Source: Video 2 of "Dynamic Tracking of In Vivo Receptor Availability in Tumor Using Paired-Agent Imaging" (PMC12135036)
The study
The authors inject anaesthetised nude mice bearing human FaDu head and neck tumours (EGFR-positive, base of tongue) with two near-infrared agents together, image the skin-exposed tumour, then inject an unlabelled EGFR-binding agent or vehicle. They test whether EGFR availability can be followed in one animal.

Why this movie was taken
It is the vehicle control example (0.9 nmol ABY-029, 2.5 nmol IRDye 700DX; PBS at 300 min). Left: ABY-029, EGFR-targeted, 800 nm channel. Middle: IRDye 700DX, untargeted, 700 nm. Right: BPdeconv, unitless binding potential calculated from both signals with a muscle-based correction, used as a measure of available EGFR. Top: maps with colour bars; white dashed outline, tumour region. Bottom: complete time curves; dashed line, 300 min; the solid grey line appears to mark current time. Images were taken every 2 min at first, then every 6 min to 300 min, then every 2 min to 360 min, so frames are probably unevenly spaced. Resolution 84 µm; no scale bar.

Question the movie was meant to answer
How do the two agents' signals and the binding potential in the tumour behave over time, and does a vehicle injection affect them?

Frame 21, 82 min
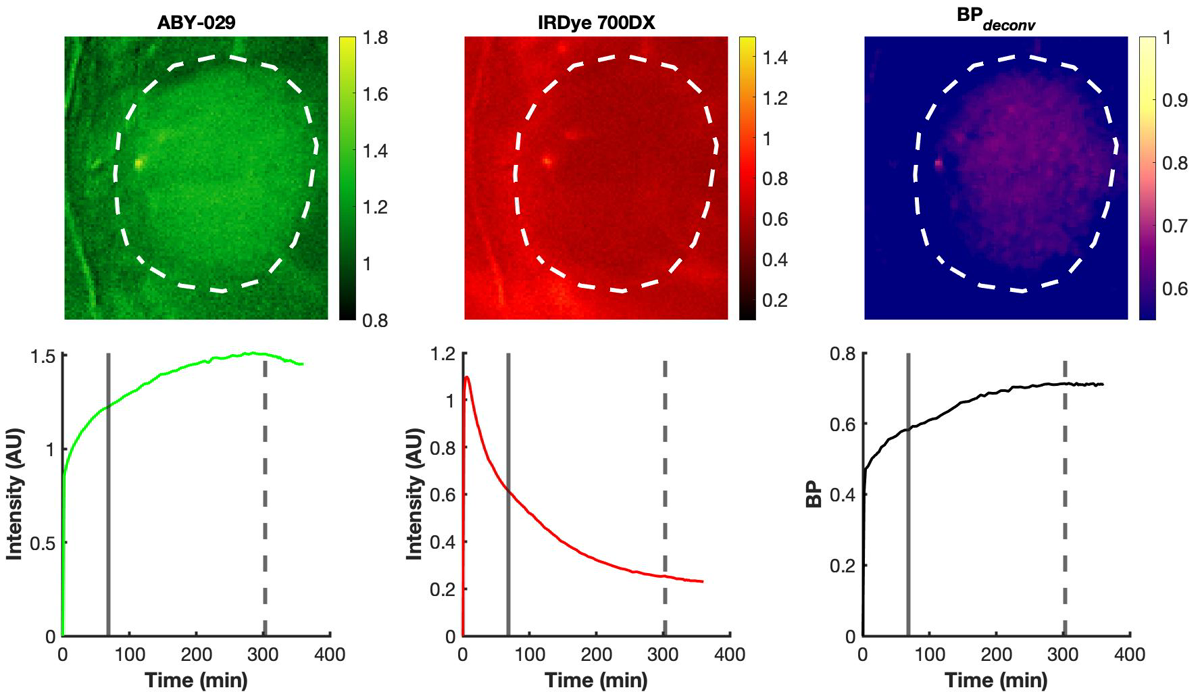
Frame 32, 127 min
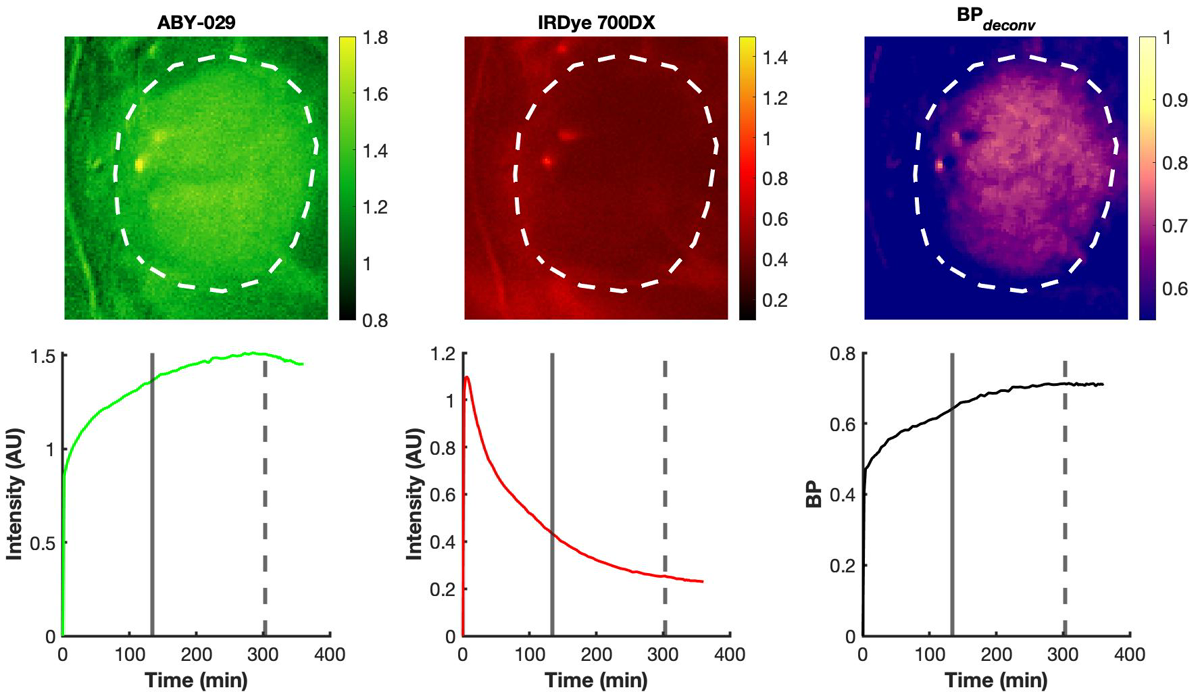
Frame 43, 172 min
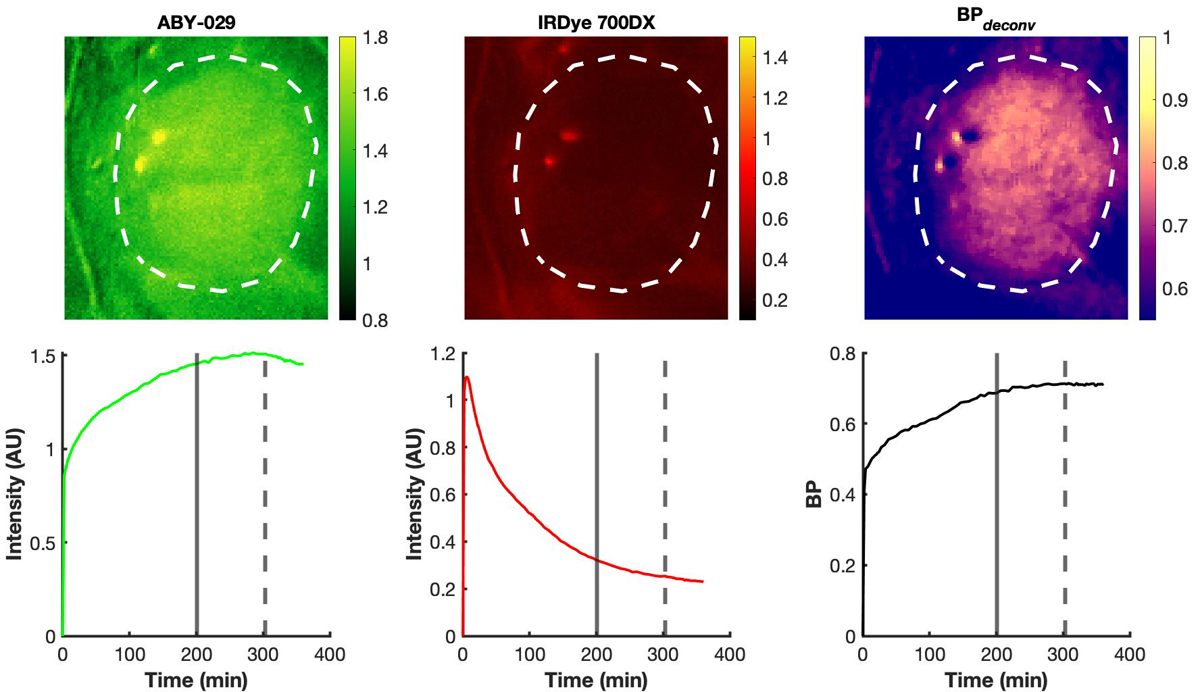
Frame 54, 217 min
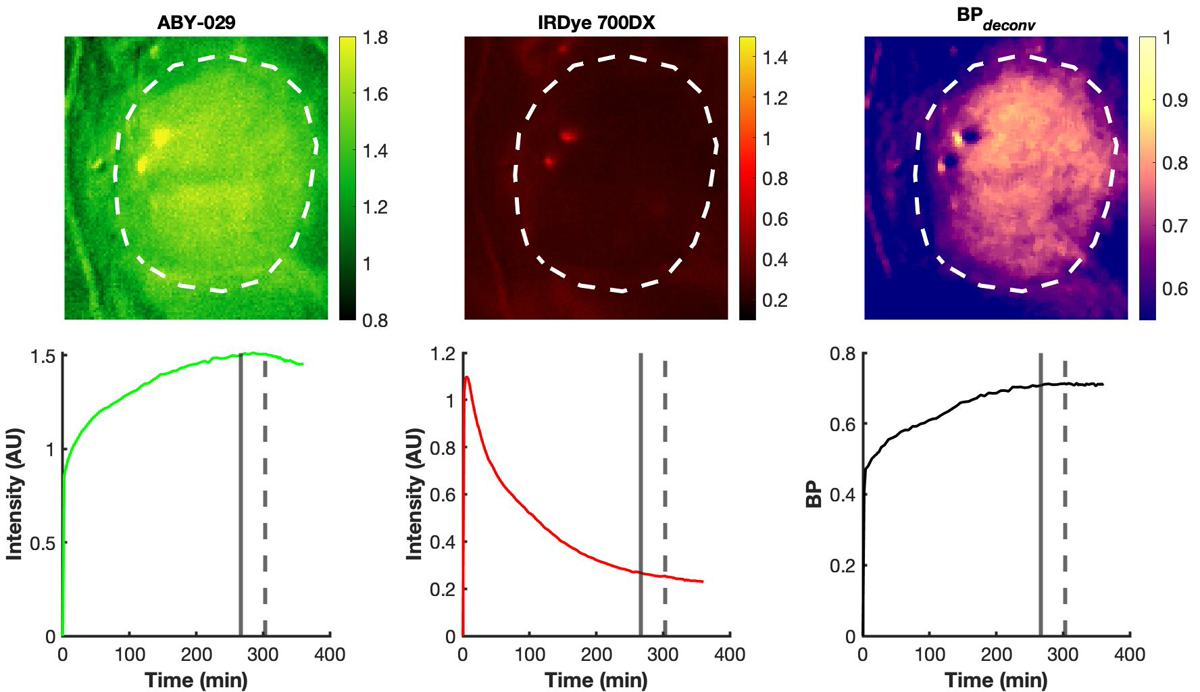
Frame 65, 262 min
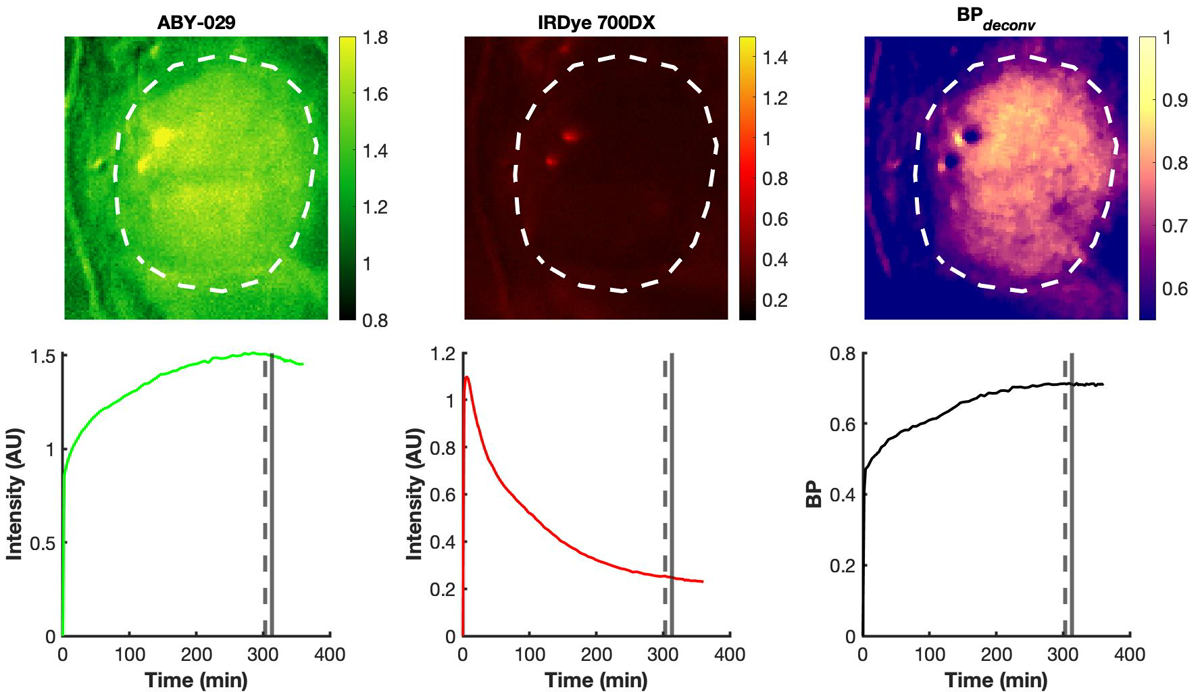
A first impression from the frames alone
Two marginal foci retain untargeted tracer with different, staggered kinetics. Seen: the first focus stands out in IRDye 700DX by about frame 16, stays near 1 while the tumour drains, then fades. The second is clear only from about frame 21, is elongated toward the interior, and stays near 0.65-0.7 with little further loss, so it becomes the stronger of the two by about frame 51. ABY-029 shows the same order: the first focus dominates around frames 21-33, the second from about frame 41. Established: untargeted tracer should wash out as plasma falls. Inference: these may be poorly draining pockets, leaky or thrombosed vessels, or lymphatic or interstitial pools that fill at different times. A common artefact would be less likely to give two different time courses. EGFR binding alone cannot explain retained untargeted dye. The cause is not shown, and slow movement of fluid from one focus to the other is only a possibility.

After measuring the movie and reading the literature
Small marginal spots collect both dyes late
In one vehicle-treated mouse, two roughly quarter-millimetre spots inside the tumour edge gather both the receptor-seeking dye and the inert dye tens of minutes after injection and hold them for hours while the inert dye drains from the tumour around them; the cause was not tested.

The decisive tests of cause cannot be run: the movie has no raw or pre-injection image and there is no histology. What can be said is that, in one vehicle-control mouse, 2 of 2 named spots behave much as the first reader described.

An inert dye should leave tissue as it leaves blood. Across most of this tumour IRDye 700DX falls to 0.22 of its early value. The first spot emerges at 32 min, holds near 1 until 92 min, then declines to 0.59. The second follows the tumour for about an hour, emerges at 67 min with its tail pointing inward, holds 0.75-0.62 and overtakes the first at 242 min. Control sites reach only about a tenth of this contrast. ABY-029 gives the same order, with onsets at 32 and 61 min, though its display clips later. A third focus outside the outline behaves similarly at 700 nm.

So the spots fill late rather than merely failing to empty. EGFR binding cannot account for this, because the untargeted dye is kept too. A moved object should leave a dark partner: a fold at the side of the field does so at 800 nm, whereas the foci do not at 700 nm. Still, fold contrast also rises gradually, the first focus shifts by 2-3 pixels late, and small dark values exist at 800 nm, so a minor motion share remains possible.

The display adds two distortions. Every pixel is scaled to its own early value, and the channels are offset by about 7-10 panel pixels at the foci and at the distant fold alike. That offset accounts for the dark and bright pairs in the binding-potential map (at or below about 0.56 against up to 0.99; tumour 0.77), which should not be read as receptor differences.

The likeliest cause, by inference only, is small oozing, leaking or poorly drained pockets at a surgically exposed margin. The spots do not widen over five hours. Walled spaces such as lymphatics or veins are equally invisible here and cannot be separated. Movement of fluid from one spot to the other has no support: there is no bright bridge.

The finding did not repeat. In 2 of 2 other movies the central tumour has no such foci, although the method would detect them after coarse blurring; their edges show only broad retention.

The paper does not report or plot the foci in its text, Figures 1-3 or Supplemental Figures 1-2. Uneven uptake and washout of untargeted agents in xenografts are already known (PMC3559248; also). This is a real, single-animal case of a known kind.

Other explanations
1. Pre-existing walled space (lymphatic, duct, vein, cyst, necrotic pocket) filled by slow exchange: ~22%. For: fixed shape, B's elongation. Against: no structure visible. Not separable here from the best explanation.

2. Motion or normalisation ghost: ~8%. For: fold contrast also builds gradually; A's weak early peak lies at y=129 at frame 13 and y=122 at frame 16, though it has almost no excess at frame 13; 800 nm drift 1.6 px at frame 16; late 2-3 px shift of A. Against: a moved bright object should leave a dark partner. Positive control: a fold feature outside the outline at 800 nm shows both, +0.30 / -0.22 at frame 89. The foci at 700 nm show +0.32 to +0.36 / -0.02 to -0.03; at 800 nm A shows +0.30 / -0.10 and B +0.19 / -0.06, so a small motion share is possible there. Pixel noise at the foci is ordinary, so they were not unusually dim at baseline.

3. Fixed autofluorescent debris or background error: ~6%. Pre-injection frames are missing, so the reader's own refuting test cannot be run. A constant source would make A's excess over tumour keep growing; it falls from 0.47 to 0.37. B shows none until ~60 min, although after ~120 min B alone is roughly compatible with a constant part.

4. EGFR hot spot: ~2%. Untargeted dye is retained in the same foci.

5. Channel misregistration: a modifier, not the cause. 800 nm sits ~7-10 px left and 2-3 px below 700 nm at the foci and in the fold strip alike. It accounts for the BP dark/bright pairs but not for time courses within one channel.

6. Flow from A to B: no support. The midpoint between them is no brighter than points beside it (67 min: 0.64 against 0.59-0.64; 188 min: 0.37 against 0.32-0.36).

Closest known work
Nearest opened: PMC3559248 (passages), DCE-MRI of cervical xenografts: voxels differ strongly in uptake and washout of a small untargeted agent, with highest exchange at the periphery. Same heterogeneity; what is left as new is only late, staggered sub-millimetre foci holding two co-injected dyes in one mouse.

PMC9527767 (passages): same dye pair in xenografts; nonspecific uptake and retention confound targeted signal. No timed foci in the passages read.

PMC3315578 (passages): live imaging of dextran leaking from tumour vessels over hours; different host, tracer and scale.

PMC12135036: the source, opened. PMC6238644: not opened, abstract opening only, interstitial flow by DCE-MRI. Tumour vascular bursts are recalled from memory; searches did not return such a paper.

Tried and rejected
Could not be run: pre-injection check, raw-intensity fit, histology, second tracer, and the reader's exchange-rate fit (values are normalised, 800 nm is clipped).

Run and negative for the finding: repetition in the central tumour of the other movies (0 of 2); A-to-B bridge (none); A's integrated excess 19 to 16 while B's rises 14 to 28 from 92 to 235 min, which does not demonstrate transfer.

Run and negative for rivals: dark-partner test with a fold as positive control; dim-baseline noise test; constant-source model for A.

Discarded: a check (wrong crop, replaced by); infinite z-scores in a check (zero control variance after colour quantisation); block-size estimates for the other movies in a check (ambiguous, affected by video compression). No sustained step in the foci at vehicle injection; only single-frame jumps.

